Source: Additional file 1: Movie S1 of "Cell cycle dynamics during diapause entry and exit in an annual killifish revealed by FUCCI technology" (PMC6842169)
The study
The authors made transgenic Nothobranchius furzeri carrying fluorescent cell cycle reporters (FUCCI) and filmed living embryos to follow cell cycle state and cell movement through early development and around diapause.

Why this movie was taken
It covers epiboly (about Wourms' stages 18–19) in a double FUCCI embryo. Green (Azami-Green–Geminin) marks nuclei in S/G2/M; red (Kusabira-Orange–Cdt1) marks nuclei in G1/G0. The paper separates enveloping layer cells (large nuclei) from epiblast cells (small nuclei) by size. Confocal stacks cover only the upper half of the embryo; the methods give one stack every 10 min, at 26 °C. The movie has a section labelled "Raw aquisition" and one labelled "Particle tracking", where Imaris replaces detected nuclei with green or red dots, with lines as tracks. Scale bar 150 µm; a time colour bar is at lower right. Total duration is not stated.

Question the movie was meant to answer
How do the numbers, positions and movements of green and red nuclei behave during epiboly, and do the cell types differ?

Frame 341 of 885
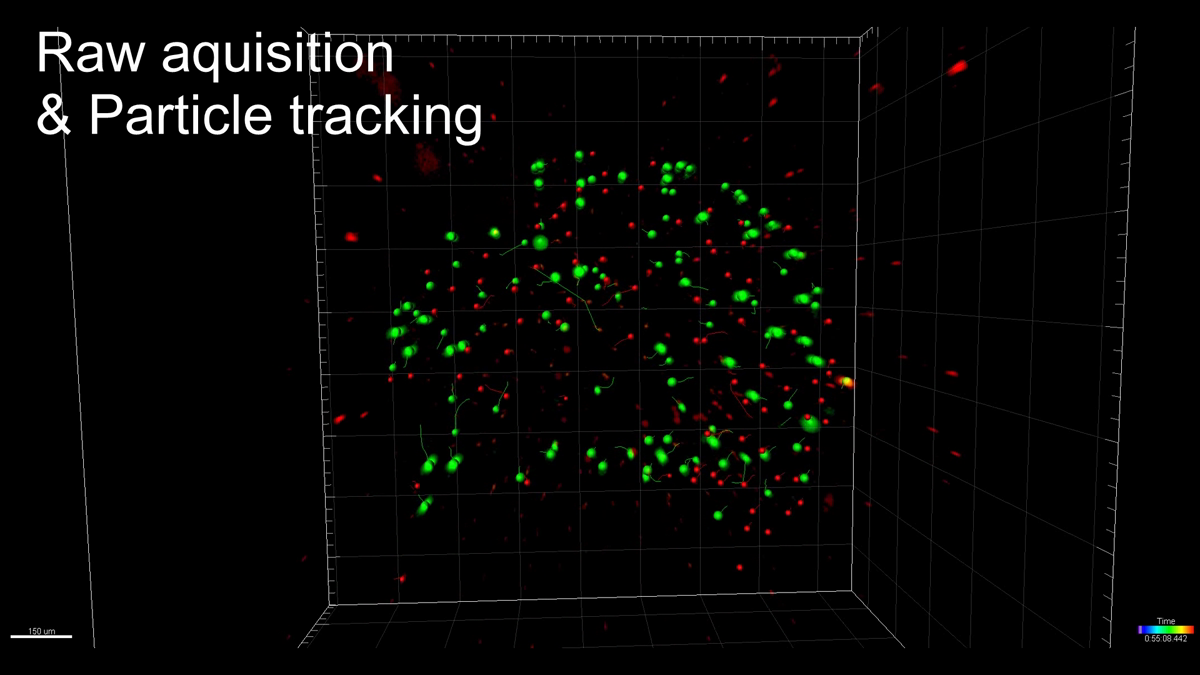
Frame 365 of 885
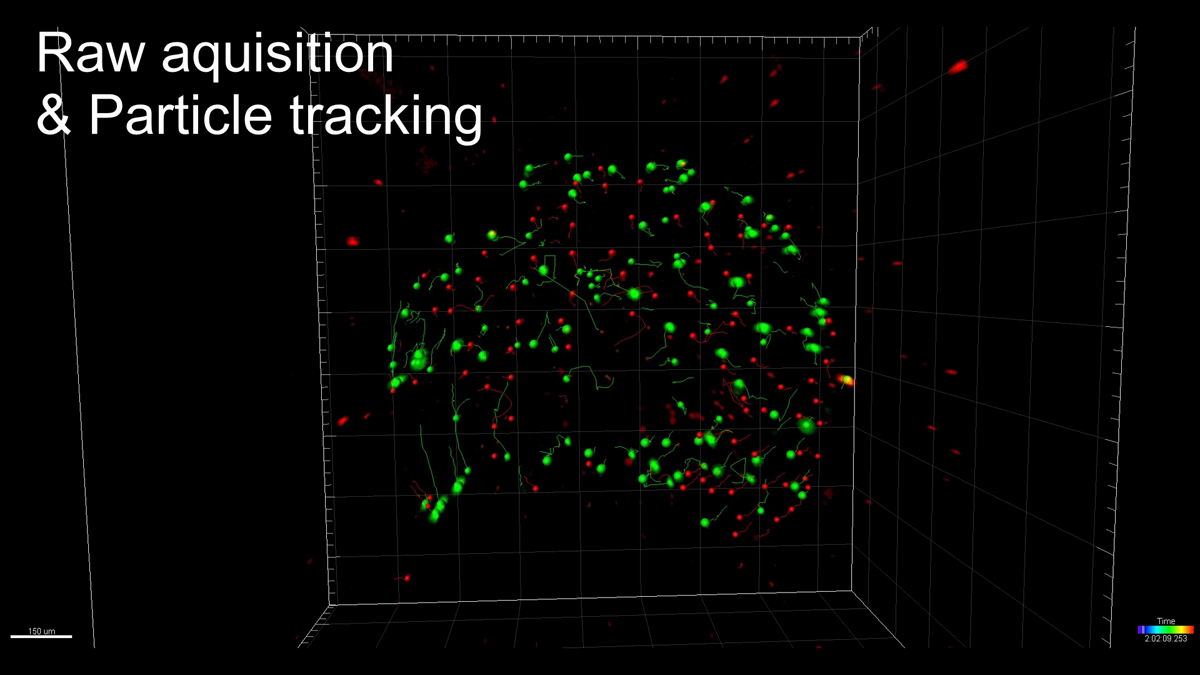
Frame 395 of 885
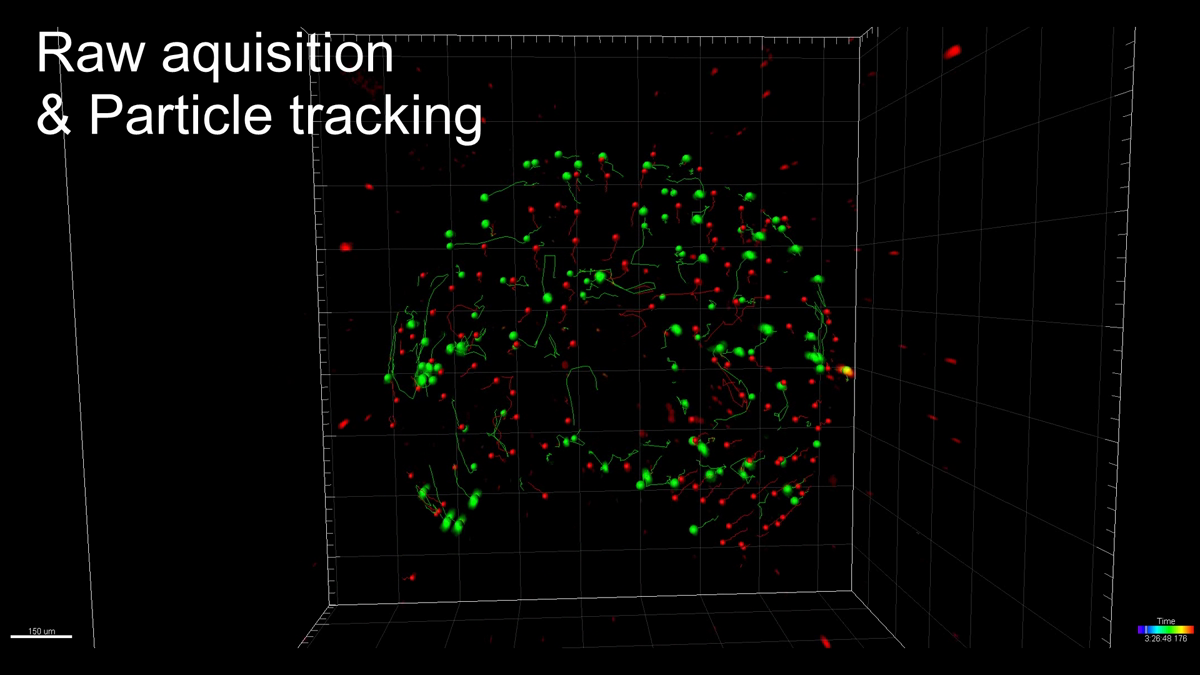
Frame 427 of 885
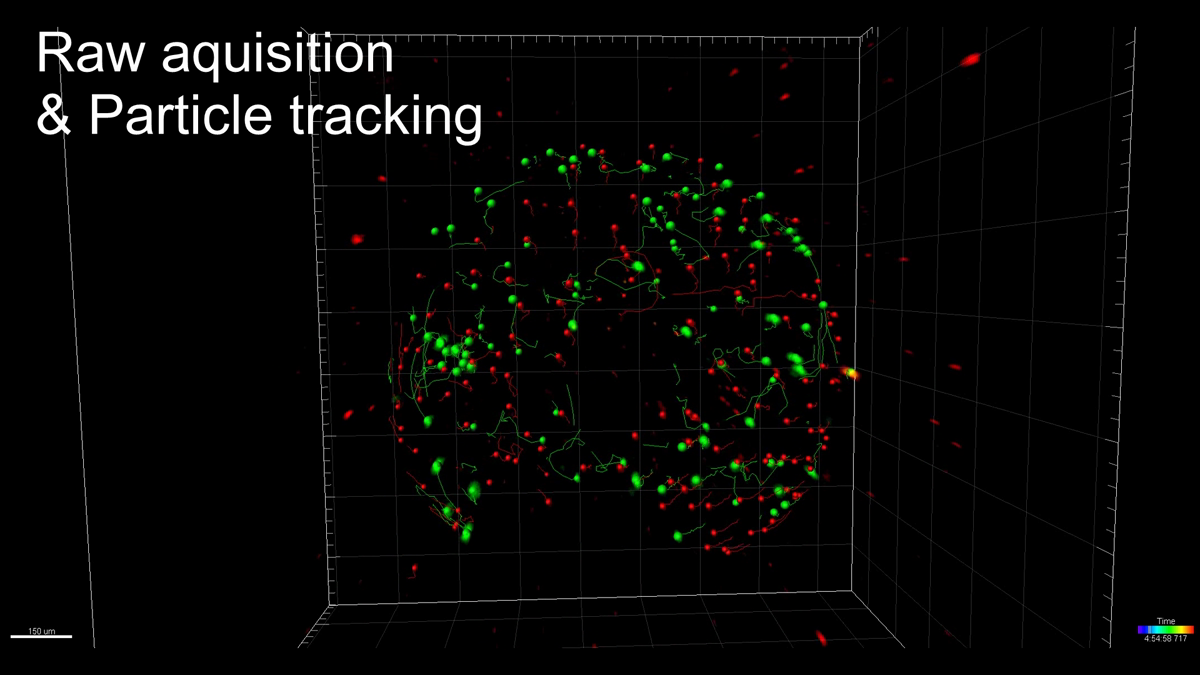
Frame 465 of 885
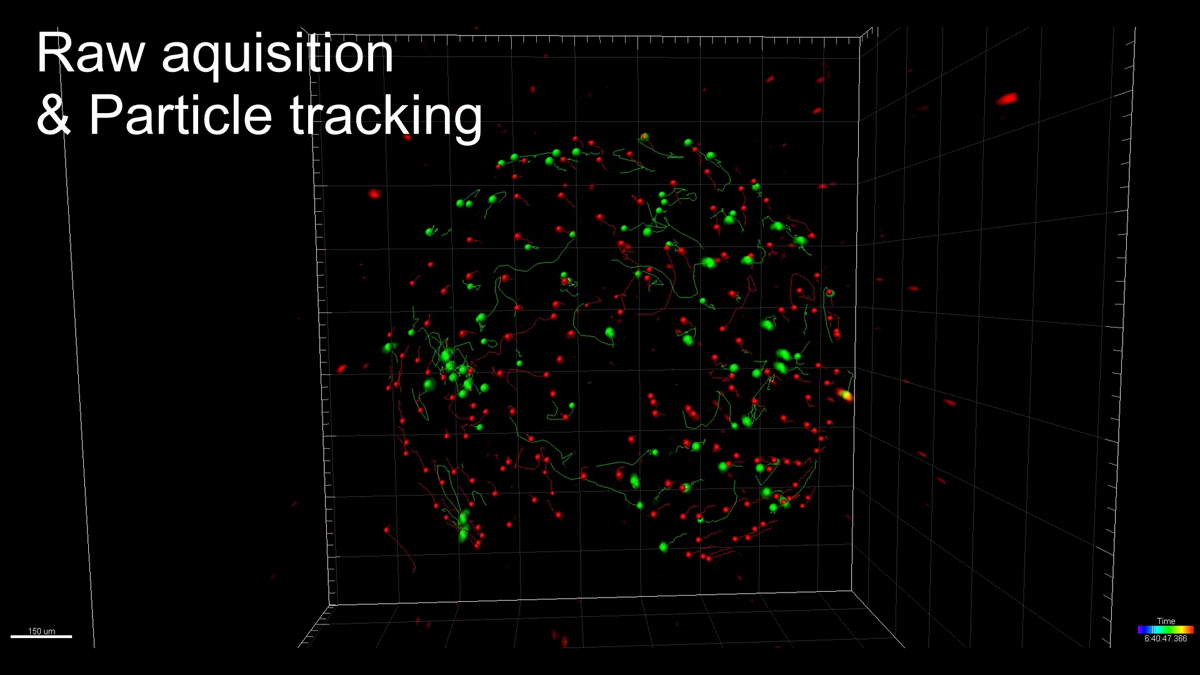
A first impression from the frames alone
Large Geminin-positive nuclei swell abruptly, stay diffuse for 1-4 h, then lose Geminin without visible daughters. Seen: single large nuclei become round and diffuse, about 40 µm across, within about one 10 min step. They do so one at a time rather than as a wave, and later fade or collapse. The former crest glider swelled at about 7 h and vanished at about 11.3 h. Known: Geminin spreads through the cell at nuclear envelope breakdown, and APC/C destroys it at mitotic exit; EVL cells of another annual killifish fail cytokinesis during epiboly [PMC5465322]. Inference: these cells may arrest in mitosis and slip out, becoming polyploid or binucleate, which would make EVL cells grow by failed division as the sheet stretches. Extrusion or death remains possible. Hours in a mitosis-like state is unusually long for an embryonic cell.

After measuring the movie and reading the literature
Large green cells swell before going dark
In one killifish embryo, six large cells carrying an 'about to divide' marker were seen to turn suddenly into bigger, dimmer green balls and go dark one to four hours later, which could be a slow division, a stalled one or cell death; the movie cannot tell which.

What cannot be said comes first. The movie has no chromatin, membrane, DNA-content or death marker, no confirmed normal division to compare with, and one embryo. Mitotic arrest, slippage and polyploidy are therefore untested.

The swelling itself is real. The cited frames carry tracking dots, but the same recording runs without them in frames 1-253. There, 6 round events were followed from onset to loss. In one 10 min step each compact green nucleus became larger (19-31 to 24-35 um at half maximum) and dimmer, stayed so for 1.1-4.2 h and went dark. Neighbours did not change size. Automatic detection barely beat its time-reversed control (8 against 5), so the count rests on inspection.

Several measurements limit the reading. Total green at the step varied from 0.66 to 1.41, rising where the start was saturated and falling in D, so conservation is not shown. Slowing after swelling was clear in 2 of 4 cells with prior motion (C, D), not in E or F. The sharp final loss was measured cleanly in 4 of 6.

Two parts of the first description need changing. At least one dim round body at the lower margin lasted about 10 h. And 3 further cells became irregular, 2 of which broke into smaller green pieces.

Layer identity is doubtful. Width before swelling falls in the paper's EVL range in 4 of 6, but C and D wander through the red lattice, and large green tracks step at 47 um/h (15 tracks) against 21 for large red (only 4 tracks). The paper calls green cells epiblast with 8-12 um nuclei. I favour deep cells; A, B and E could be EVL.

The state could be slow division, arrest, or death. Daughters lacking Geminin would be dark, so their absence says little; no new red nuclei were found at 0 of 6 sites, but the test had almost no power. Break-up and long persistence favour death for some cells. I also drop the idea that swelling is the usual exit: 0 of 14 reviewed compact endings was a convincing direct loss, but 9 events cannot explain most of the fall of about 53 green cells in Fig. 4.

The source text read does not describe it. The nearest opened paper, PMC5465322, reports failed EVL cytokinesis in another annual killifish; what is left as new is a description of the hours-long diffuse state. It could not be tested in S2 or S3. Decisive test: H2B and membrane labels every 1-2 min with phospho-histone H3 and a caspase marker.

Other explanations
1. Cell death with a leaky nucleus, then lysis or engulfment, about 35%. For: 2 of 3 irregular cells break up; bodies dim for hours; no visible successors in 0 of 6; green cells touch B and D as they vanish, perhaps chance. Against: smooth round plateau; the paper says its later fall in visible cells is not cell loss, though that concerns the end of epiboly. No death marker.
2. EVL cells failing cytokinesis (the first reader's view), about 12%. For: FWHM before swelling lies in the paper's EVL range (21-27 um) in 4 of 6 (B, C, E, F); A is above, D below; failed EVL cytokinesis is reported in A. nigripinnis. Against: C and D cross the red lattice. A and B have no usable prior motion and E shows little, so they are not excluded.
3. Nuclear rupture or leak in a live interphase cell, about 5%. For: track 26, a bright nucleus with a diffuse moving body. Against: the signal ends in loss.
4. Rendering, focus or overlay artefact, about 1%: neighbours unchanged, no overlay in frames 1-253. Photobleaching was not measured separately; compact nuclei stay saturated for hours.

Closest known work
Nearest opened: PMC5465322 (opened by search terms), Austrolebias nigripinnis epiboly. Same: annual killifish, epiboly, failed cytokinesis in EVL named; deep cells have one asynchronous division round. Differs: membrane/actin labels, EVL, no Geminin and no hours-long diffuse state in passages read. Left as new: the hours-long enlarged Geminin-positive state in large cells of N. furzeri, as a description.
PMC4177712 (opened by search terms): FUCCI mRNA in N. furzeri, green then red in epiboly, slow cycle put down to slower S/M. Differs: no diffuse Geminin or long mitosis in passages read.
PMC6842169: source, opened.
PMC9520339 (abstract in search only): drug-induced mitotic arrest ending in death or slippage in cultured cells.
PMC3776766 (abstract in search only): apoptosis avoidance under anoxia in A. limnaeus.

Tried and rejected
First automatic detector found nothing because its area cut-off was too high. A later one gave 16 candidates, several being overlaps of two nuclei. Strict forward/reverse test 8 vs 5, not decisive. Aperture values of B after still 9 and C after about 64 jump to neighbours and were not used.
Claim that swelling is the usual exit of large green cells: dropped. 14 compact track endings were reviewed and 0 of 14 was a convincing direct disappearance, most being crossings or link breaks, some unresolved in crowds; but track 40 was not reviewed, tracks 32 and 86 faded with no onset seen, and the 9 events with onset are at most about a sixth of the net fall of about 53 green cells in Fig. 4.
Red pair after D: both nuclei were already present beside it, not accepted as daughters; red doublet near E is offset, not accepted. S3 size scan confounded by merged clusters. Only 5 literature searches.

